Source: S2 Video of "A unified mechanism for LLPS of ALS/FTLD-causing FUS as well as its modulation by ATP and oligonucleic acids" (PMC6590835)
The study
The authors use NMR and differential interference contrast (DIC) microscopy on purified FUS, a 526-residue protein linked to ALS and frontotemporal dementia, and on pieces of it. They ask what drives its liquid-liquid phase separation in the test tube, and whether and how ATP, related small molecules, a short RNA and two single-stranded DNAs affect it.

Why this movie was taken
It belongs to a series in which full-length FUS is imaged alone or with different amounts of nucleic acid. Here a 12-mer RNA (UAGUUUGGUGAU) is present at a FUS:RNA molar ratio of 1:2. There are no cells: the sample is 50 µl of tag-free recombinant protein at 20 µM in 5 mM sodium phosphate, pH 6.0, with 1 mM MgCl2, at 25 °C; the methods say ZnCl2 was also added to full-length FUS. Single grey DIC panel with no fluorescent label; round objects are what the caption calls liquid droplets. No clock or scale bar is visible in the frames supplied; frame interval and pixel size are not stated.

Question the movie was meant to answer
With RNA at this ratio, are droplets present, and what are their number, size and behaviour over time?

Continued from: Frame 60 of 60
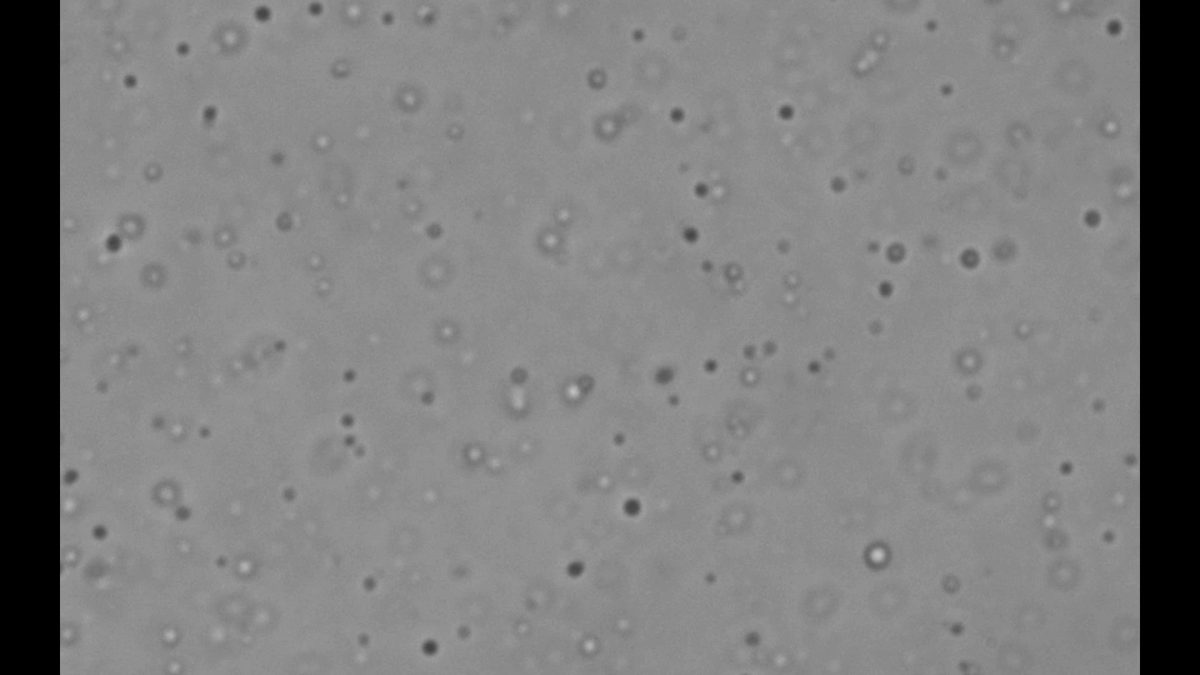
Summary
FUS demixes when its tyrosine-rich N-terminal domain and arginine/glycine-rich segments make many weak contacts between chains, as other work shows. RNA can bridge chains or, in excess, saturate their binding sites; a review from the field describes enhancement and then dissolution for full-length FUS [PMC11346406]. Here, a twofold molar excess of the 12-mer leaves FUS condensed as many small, round droplets from frame 1 to frame 60 (real time unknown; the 60 frames hold only 31 distinct images). The droplets diffuse independently, without common flow, dissolution or loss.

Neighbours meet often, and most encounters end with both members intact. Right of centre, a small disc formed a bump on its ringed neighbour by frame 37, was clear of it by frame 40, then met and left it again. The pair just below the centre looked nearly merged at frames 25 and 50, yet showed two members at frame 60. Two encounters differ. At the left edge, two dark discs touched at about frame 26, became one compact body by frame 32 and had not parted by frame 60. Two discs above and right of the centre became two-lobed at frame 50 and nearly round at frame 60. Both are probable fusions, not proven ones.

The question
Droplets are clearly present at FUS:RNA 1:2 in every frame. They are numerous, about 200 dark profiles per field plus a similar number of bright-centred ones, with no clear trend in number (dark profiles 186–217). Compact discs differ about twofold in apparent width, partly because of focus; absolute size cannot be given without a scale bar.

Their behaviour is Brownian: successive steps are nearly uncorrelated, and the typical step between distinct images is about half a disc's apparent width. Most encounters are reversible. Counted the same way, the companion movie of FUS alone shows about 16 dark profiles and the one at RNA 1:10 about 10. RNA at 1:2 therefore probably promotes phase separation and a larger excess dissolves it, with the caution that each condition is one field at one focal plane.

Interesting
1. Droplets seldom fuse despite repeated close approaches, and the two probable fusion products round up incompletely. Bound RNA might charge their surfaces, or their interiors might be viscous. I am confident that many encounters are reversible, but unsure that those droplets truly touch. Confocal imaging in depth, zeta potential at several RNA ratios and optical-tweezer fusion would separate these.

2. Some neighbours stay together for long periods without merging, notably the pair just below the centre (frames 1–60). Weak surface adhesion is possible; chance overlap in depth remains a serious alternative. Three-dimensional tracking, with salt or RNA varied, would test it.

3. Mobility varies with size and perhaps with place. Among in-focus discs, broader ones take modestly smaller steps, as diffusion of larger spheres predicts. A few broad, faint rings hardly move during the whole movie and are absent from the companion movies, so they are probably in this sample, perhaps droplets stuck to glass. I am confident that they are nearly immobile, but not of their identity. Refocusing through the depth, on passivated glass, would show what they are.

